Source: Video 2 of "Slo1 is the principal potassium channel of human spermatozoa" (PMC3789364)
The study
The authors use patch-clamp recording, together with antibody staining and other methods, to work out which potassium channel carries the potassium current of human sperm, how it is regulated and what it might do for sperm movement.

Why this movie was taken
It is the treated half of a pair; Video 1 shows sperm in the control high saline (HS) solution. Here purified human ejaculated sperm, plated on a coverslip, were filmed after incubation (25 min according to the text) in HS solution with 100 nM charybdotoxin, a scorpion toxin known as a blocker of certain potassium channels. Single panel, greyscale transmitted light, no fluorescent marker. Recorded with a high-speed camera on an Olympus IX71 microscope at 960 frames per second; the methods give playback at 200 frames per second, about five times slowed. The real time between frames in this file is not certain. The caption gives the scale bar as 5 mm, which is probably a misprint for µm. A cut-off label at lower left is not readable.

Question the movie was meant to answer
How do the sperm tails beat in the presence of charybdotoxin, and does the pattern differ from that in control solution?

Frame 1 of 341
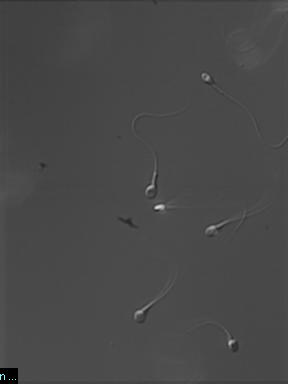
Each human sperm is a head carrying condensed DNA, a midpiece wrapped in mitochondria, and a long flagellum whose dynein motors slide axonemal microtubules against one another. Sliding that alternates between sides and travels along the tail becomes a propagating bend. From other work, potassium leaving through flagellar channels pulls the membrane potential negative, and this potential affects calcium entry, notably through CatSper; calcium in turn makes the beat deeper and more asymmetric. Charybdotoxin should block susceptible potassium channels, probably depolarizing the cell, but the effect on calcium and beating is hard to predict, since depolarization favours CatSper opening yet weakens the electrical pull on calcium.

These cells have already had their toxin incubation, so no untreated state appears here. Their flagella are caught in different shapes: the central sperm has a strong bend midway along its tail and a reverse curve nearer the head, while others hold shallower arcs. Such curvature fits active beating at different phases, but one frame cannot prove motion or give frequency. The lower-left tail's doubled outline probably comes from blended exposures of a fast-moving tail. The strand crossing the right-hand sperm's tail may be different: a faint line leads toward the crossing from the bright-headed cell, so it could be that neighbour's flagellum. Whether heads are stuck to the coverslip, and whether the toxin altered anything, requires later frames and the control movie.

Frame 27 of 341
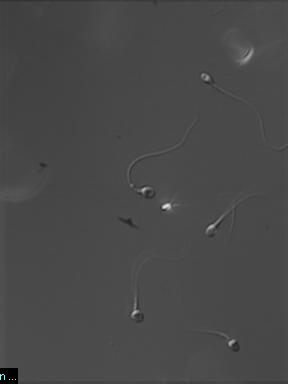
The sperm are beating actively in the toxin: dynein-driven bends form near the neck and travel toward the tail tip, so the flagella still have ATP and working axonemes. Most heads stay in place while their tails swing, so these cells are probably stuck to the coverslip and cannot turn the beat into forward swimming. Three lower cells nearly return to their starting shapes after about 17 frames and begin the cycle again.

The central sperm is slower: its mid-tail bend runs off the tip, an opposite bend follows, and then a deep bend builds at the neck, turning the midpiece through about 100 degrees by frame 27, with no full cycle completed. Calcium could favour such a deep neck bend, but differences between cells or in adhesion could too; charybdotoxin cannot be credited without the control.

The strand crossing the right-hand sperm's tail persists throughout, so it is a real structure, either a split tail or, more probably, another cell's flagellum lying across it.

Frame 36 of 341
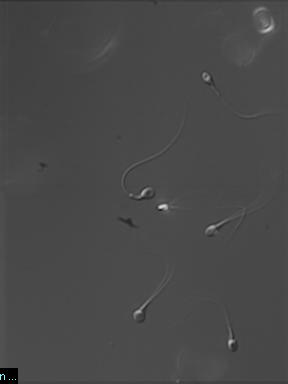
The toxin-treated flagella keep passing bends from head to tip, and this interval catches several reversing side. In the lowest sperm, the bend beside the head moves outward and the tail behind it straightens, as expected when dynein-driven sliding travels along the axoneme. The lower-left and right-hand sperm swing the first part of the tail across with little head displacement, while the uppermost sperm's tail curve reverses. The outer tails of the lower-left and uppermost cells fade mid-swing; they may leave the focal plane, as in a three-dimensional beat, although compression could erase such thin, fast parts.

The central sperm instead keeps adding to one bend. Its front bend stays near the neck and tightens into a hook, turning the midpiece about another 50 degrees the same way, as if sliding near the base goes on in one direction without being switched off. A delayed switch, adhesion or a slower rhythm could each produce this.

The strand crossing the right-hand sperm's tail shifts with it, suggesting attachment or entanglement, as would happen with a neighbour's flagellum. None of this yet shows a charybdotoxin effect.

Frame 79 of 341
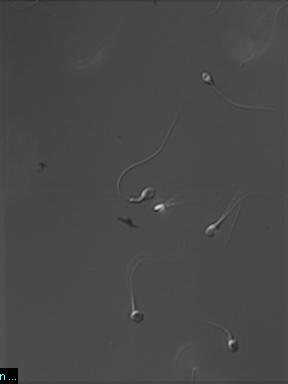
The toxin-treated flagella keep up a regular rhythm, so dynein sliding still switches sides on schedule. The uppermost sperm carries a bend from its front tail toward the tip twice, and by this frame a new shallow curve is near the front, giving 21 to 23 frames per cycle. The lower-left sperm repeats its shapes after about 35 frames, fitting two of the 17-frame cycles noted earlier. At one camera exposure per frame, these would be roughly 40 to 55 beats per second, well above the roughly 20 per second measured in tethered human sperm elsewhere (PMC5680276), so this file probably skips or blends exposures.

The lowest sperm curves its tail mainly toward one side, suggesting an asymmetric beat, perhaps calcium-biased, although adhesion could also do this.

The central sperm holds its hook while its neighbours complete two or more cycles. The hook tightens a little further until about frame 72 and has just begun to relax by frame 79; the outer tail flexes only modestly. Such a held bend could reflect high calcium, a fault in dynein switching or a restrained tail. One cell differing among similarly treated neighbours is weak evidence for charybdotoxin.

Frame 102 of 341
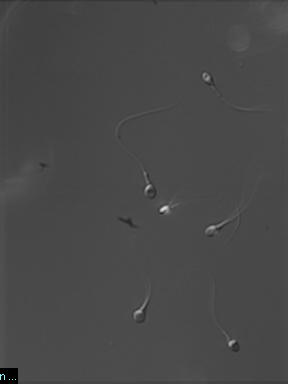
The central sperm finally releases its long-held front bend, so its axoneme can still switch sides. The hook loosens slowly until about frame 91; within the next 11 frames the neck straightens, the midpiece swings back through just over a right angle and the curve travels outward, reaching mid-tail. The head pivots in nearly the same place, suggesting adhesion that permits rotation. A failed axoneme or fixed tail restraint, raised earlier, now looks unlikely. A long hold followed by quick release suggests that dynein switching was delayed, perhaps by calcium or mechanical load; neither is measured here.

Its neighbours continue steadily, each at its own pace: the lower-left and right-hand cells repeat their shapes after 17 to 18 frames, the lowest after about 14, and the uppermost after about 23. The lower-left tail shortens from view again at the same phase, favouring an out-of-plane beat over compression. None of these neighbours holds a bend, so the toxin bath does not by itself force a hold; the central cell may be more sensitive to it, or differ in load or attachment.

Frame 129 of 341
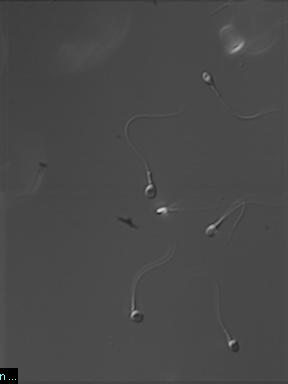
The central sperm has gone from holding one bend to beating rhythmically: dynein activity now switches sides soon after each bend leaves the neck. As the released curve moves toward the tip, an opposite bend forms behind it by frame 107. A third, matching the first, starts at the neck by frame 115 and reaches mid-tail by frame 129, nearly restoring the frame 102 shape. This full cycle of about 26 to 27 frames shows that the axoneme is competent and the earlier hold was reversible. The midpiece now swings through about 60 degrees, far less than in the hold. A transient calcium rise or a brief mechanical catch could explain the hold; neither is visible.

The lower-left and right-hand cells repeat after 17 to 18 frames, the lowest after 13 to 14 and the uppermost after about 24. This twofold spread, with one cell changing its own rhythm under constant toxin, means that any charybdotoxin effect must be judged against the control, ideally across many cells.

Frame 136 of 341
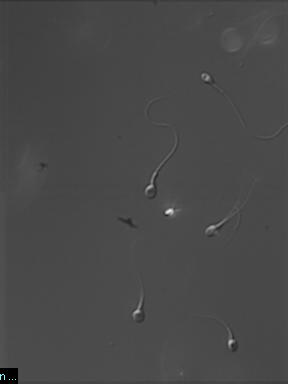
The central sperm keeps its recovered rhythm: dynein sliding switches sides again at the neck while the previous bend is still travelling outward. From about frame 131 an opposite bend grows behind the neck, and by frame 136 the flagellum carries two opposing curves, the older one tightening near the tip. The same reversal followed the frame 102 shape by about five frames, so the second cycle keeps the pace of the first. The head barely turns, so the neck and tail now take up most of the bending.

Its neighbours reverse faster. The lower-left tail swings across its midline, its outer part fading again, while the lowest goes from nearly straight to a deep bend on its usual side, supporting the asymmetric beat suggested earlier. The uppermost sends its bend toward the tip.

The bright-headed cell below the central sperm shifts toward its tail side, perhaps from head rocking or loose attachment. No charybdotoxin effect can be isolated here.

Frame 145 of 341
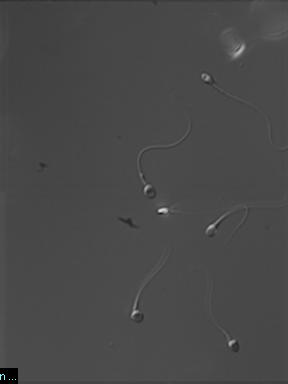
The central sperm keeps alternating its bends, so its recovered rhythm now enters a second cycle. Behind the outgoing curve, dynein sliding reverses at the neck: the opposite bend begins by about frame 139 and is deep by frame 145, close to the timing predicted by the 27-frame cycle. A prolonged stall has not returned.

The lowest sperm moves its deep bend outward and forms a shallower opposite curve behind it. Its beat therefore has both phases, but one is stronger, which refines the earlier asymmetry. Calcium could bias it this way, as could head attachment. The lower-left sperm crosses to the opposite side in about nine frames, half its 17-frame cycle, while its outer tail returns to view.

The strand crossing the right-hand sperm's tail swings with its arching tail. It can look like a fork, but a faint line from the bright-headed cell also leads to the same crossing, so an entangled neighbouring flagellum fits better than a split tail. The bright-headed cell shifts back away from its tail, favouring head rocking over detachment. None of this isolates a toxin effect.

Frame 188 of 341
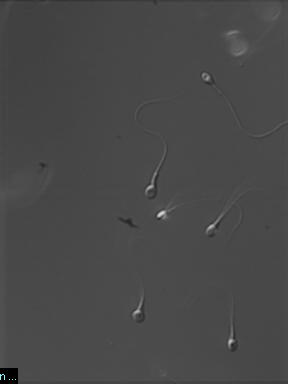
The central sperm has settled into a regular, repeating beat, so its axoneme can hold a stable switching rhythm after the long stall. A bend grows deep beside the neck, travels outward as an opposite one forms behind it, and runs toward the tip. The frame 145 shape returns at about frame 174, and the frame 159 shape at about frame 188, putting the cycle near 29 frames, slightly above the earlier 27. The head rocks but stays put, consistent with adhesion. A briefly high calcium level that then fell, or a mechanical catch that cleared, still fits this recovery.

The lowest sperm beats about twice as fast, hooking its tail to the same side near frames 152, 167 and 181.

The uppermost sperm stretches one cycle to about 27 frames, against 23 to 24 before, so a single flagellum's rhythm varies from beat to beat under constant toxin. Unequal rhythms therefore cannot be credited to charybdotoxin without the control.

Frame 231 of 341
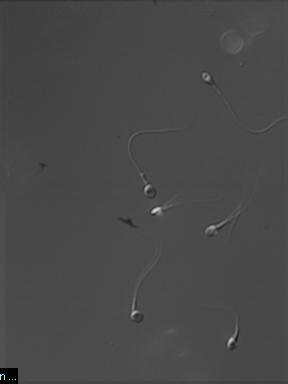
The attached sperm in toxin now keep steady rhythms, each at its own pace, so dynein switching stays reliable in several cells. The central sperm sends alternating bends from neck to tip without another stall: its shape near frame 202 is regained around frame 228, giving about 26 frames per cycle, slightly shorter than the recent 29. If calcium or a mechanical load delayed the earlier switch, that influence has not visibly returned.

The lowest sperm hooks its tail to the same side at frames 202, 217 and 231, so its one-sided bias persists. The lower-left cell repeats two cycles in about 34 frames and the right-hand cell in about 37. The uppermost sperm repeats after about 22 frames, so its one long cycle was temporary.

The bright-headed cell rocks with a net shift away from its tail, suggesting a loose tether. Around frames 214 to 224 its thin flagellum can be followed in an arc to the right-hand sperm's tail and onward into the crossing strand. That strand is therefore most probably the end of this neighbour's flagellum, tangled over the right-hand tail, rather than a split axoneme. Charybdotoxin clearly does not stop beating here, but subtler effects require the control.

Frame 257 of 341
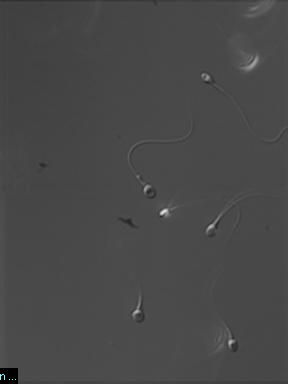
The attached sperm keep their individual dynein-driven rhythms in the toxin, with no new stall. The central sperm reverses at the neck by frame 240, sends that opposite bend outward and builds the original bend behind it by frame 253. At frame 257, 26 frames on, it has not yet regained its frame 231 shape and the midpiece is still turning, so this cycle is running longer than the last one. The lower-left sperm repeats after about 17 frames, losing its outer tail from view at the same phase, and the uppermost repeats after about 22.

The lowest sperm's hook returns at about frame 248, 17 frames after the last, within the 13- to 17-frame spread it has shown so far.

The bright-headed cell returns toward its tail side, again suggesting tethered rocking rather than progressive drift.

Blurred bodies near the uppermost and lowest sperm change shape but stay in the same neighbourhood. One alternates between disc and crescent every 16 to 20 frames, which fits the rolling head of a sperm tethered or held above focus. These bodies therefore give no evidence of free swimming in the toxin.

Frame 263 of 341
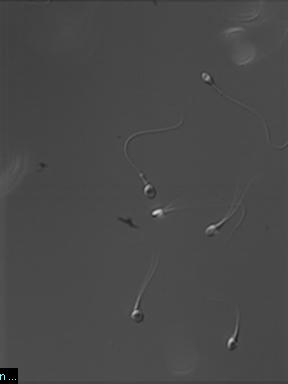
The attached sperm continue to pass dynein-driven bends outward in the toxin, each at a different phase. The central sperm now regains its frame 231 shape, making this cycle about 32 frames, the longest since its release, without a stall: its front bend edges away from the neck while the older opposite curve runs off the tip, and the head stays put. The uppermost flagellum likewise moves its front curve toward mid-tail.

The lowest sperm swings its neck to the opposite side while the outer tail lags in a hook and then fades, again showing both phases of its lopsided beat. The lower-left flagellum swings over as its missing outer tail returns; the recurring disappearance at one phase still favours an out-of-plane beat. The right-hand sperm bends its front tail the other way, with the neighbour's flagellum still lying across it. The bright-headed cell rocks away from its tail again.

Out-of-focus bodies change between crescent and disc near the uppermost cell without leaving the area, so they are probably heads rolling on a tether above focus. Nothing here isolates a charybdotoxin effect.

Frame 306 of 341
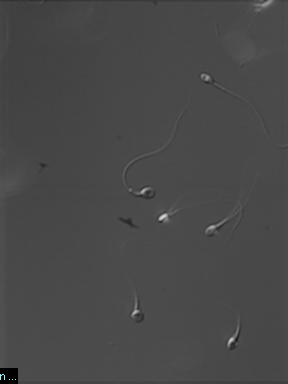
The central sperm has slipped back into a held bend, so its steady switching was not permanent. It reverses normally through about frame 277 and starts the next front bend by frame 285. At its usual 28-frame pace, a reversal resembling frame 270 was due near frame 298. Instead the bend stays near the neck and deepens through frame 306, while the head pivots sideways and the outer tail flexes only modestly, much like the first hold. Recurrence makes a one-off mechanical catch less likely and points to intermittent delay in dynein switching or repeated sticking at the neck. Calcium could contribute, but the calcium oscillations known in human sperm are usually slow.

Its neighbours keep beating: the uppermost and right-hand sperm repeat after about 22 frames, the latter slower than its earlier 18. The lowest alternates with a 14- to 15-frame cycle, so its suggested slowing did not last. Because only one cell stalls, charybdotoxin still cannot be singled out as the cause.

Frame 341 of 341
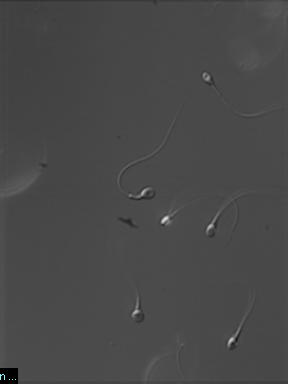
The central sperm spends the rest of the movie in its second hold: the front bend neither travels out nor reverses for more than 50 frames since it began, about two of its normal cycles. The hook keeps tightening until about frame 327 and then starts to loosen, so frame 341 again resembles frame 312. It most resembles frame 87, late in the first hold and about ten frames before release. Both holds therefore follow the same course, a one-sided bend that overgrows and slowly unwinds, and this one looks shorter. That fits a greatly prolonged half-beat, with the dynein switch delayed but not lost, better than a dead axoneme or a tail simply stuck in place. Whether it would release next is not shown; calcium remains a guess.

Its neighbours keep time: the uppermost and right-hand sperm repeat after about 23 frames, the lower-left after about 17 and the lowest after 14 to 16. The lowest cell's whole tail has by now turned toward its other side, so it has slowly pivoted about its tether, as an asymmetric beat would make it do.

These sperm therefore keep beating in charybdotoxin, but whether rhythm or holding is altered depends on Video 1.

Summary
Each sperm's flagellum is driven by dynein motors that slide axonemal microtubules. When sliding switches sides near the neck, opposite bends form and travel toward the tip. From other work, membrane potential and calcium can tune this beat; neither is measured here.

In charybdotoxin, attached sperm beat through all 341 frames, pivoting or swinging around nearly stationary heads. The lower-left cell repeats about every 17 frames, the lowest about every 13 to 17, the right-hand cell every 16 to 23 and the uppermost usually every 21 to 24, with one cycle near 27. Real time per frame is uncertain, so these are not frequencies.

The central sperm builds a one-sided bend into a hook, holds it until about frame 91, releases it by frame 102, then beats with a 24- to 32-frame cycle. From about frame 285 it builds the same hook again, which is tightest near frame 327 and already loosening at frame 341. Each hold is one greatly prolonged half-beat.

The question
Video 1 shows the same group of sperm in control solution: five heads keep the same arrangement. Each can be compared with itself, if both files share one frame interval. The central cell changes most. In control it repeats every 14 to 15 frames, its midpiece swings only about 20 to 25 degrees, and it never holds a bend. In toxin its cycle averages about 27 frames, its midpiece swings about 60 degrees in ordinary beats (frames 107 to 272), and about 160 degrees into the first hook (frames 4 to 72). So in this cell the beat becomes slower, deeper and more one-sided, which fits the authors' caption calling the pattern hyperactivation-like.

The other four change little. Their mean cycles go from about 16 to 17 frames (lower-left), 16 to 18 (right-hand), 13 to 15 (lowest) and 21 to 23 (uppermost), with broadly similar swings near the head. All five slow, but only one changes its waveform strikingly, and the right-hand cell is tangled with a neighbour only in the toxin movie. The lowest cell's asymmetry is not new: it turns about its tether by roughly 150 degrees in control and about 50 in toxin, the same way.

The toxin therefore does not abolish beating, and the before-and-after change is consistent with a toxin effect on at least one cell. Time on the glass, illumination and solution exchange also differ between recordings, so repeats with a sham exchange, washout and many cells are needed. Adhesion prevents conclusions about swimming. The target is also disputed: the authors' conclusion is Slo1 (PMC3791457), whereas another group assigns the current to Slo3 and found it insensitive to the Slo1 blocker iberiotoxin (PMC3966514).

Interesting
First, the central sperm makes nearly the same hook twice, tightening and then unwinding, and frame 341 resembles frame 87 shortly before the first release. A delayed dynein switch, perhaps through calcium, or a mechanical trap near the small bead at the end of the midpiece (frames 257 and 341) could do this. Calcium spikes known in human sperm come only about once a minute (PMC8812456), so a slow spike alone would not easily time these holds. I am confident of the recurrence and of its absence from the control movie, but not of the cause. Calcium imaging during holds, with washout, would test it.

Second, the lower-left sperm repeatedly loses its outer tail from view at one phase (for example frame 257). This probably reflects an out-of-plane beat; confidence is moderate. Fast multi-plane imaging would test it.

Third, the strand crossing the right-hand sperm's tail is most probably the far end of the bright-headed cell's flagellum, which can be followed into it near frames 224 and 341; the right-hand tail is unforked in control. The bright-headed cell stays put in control but rocks in toxin and ends about a head length from its frame 1 place, so its tether is loose. The crossing is fairly clear; whether the tails are stuck together is not. Membrane labelling would show.

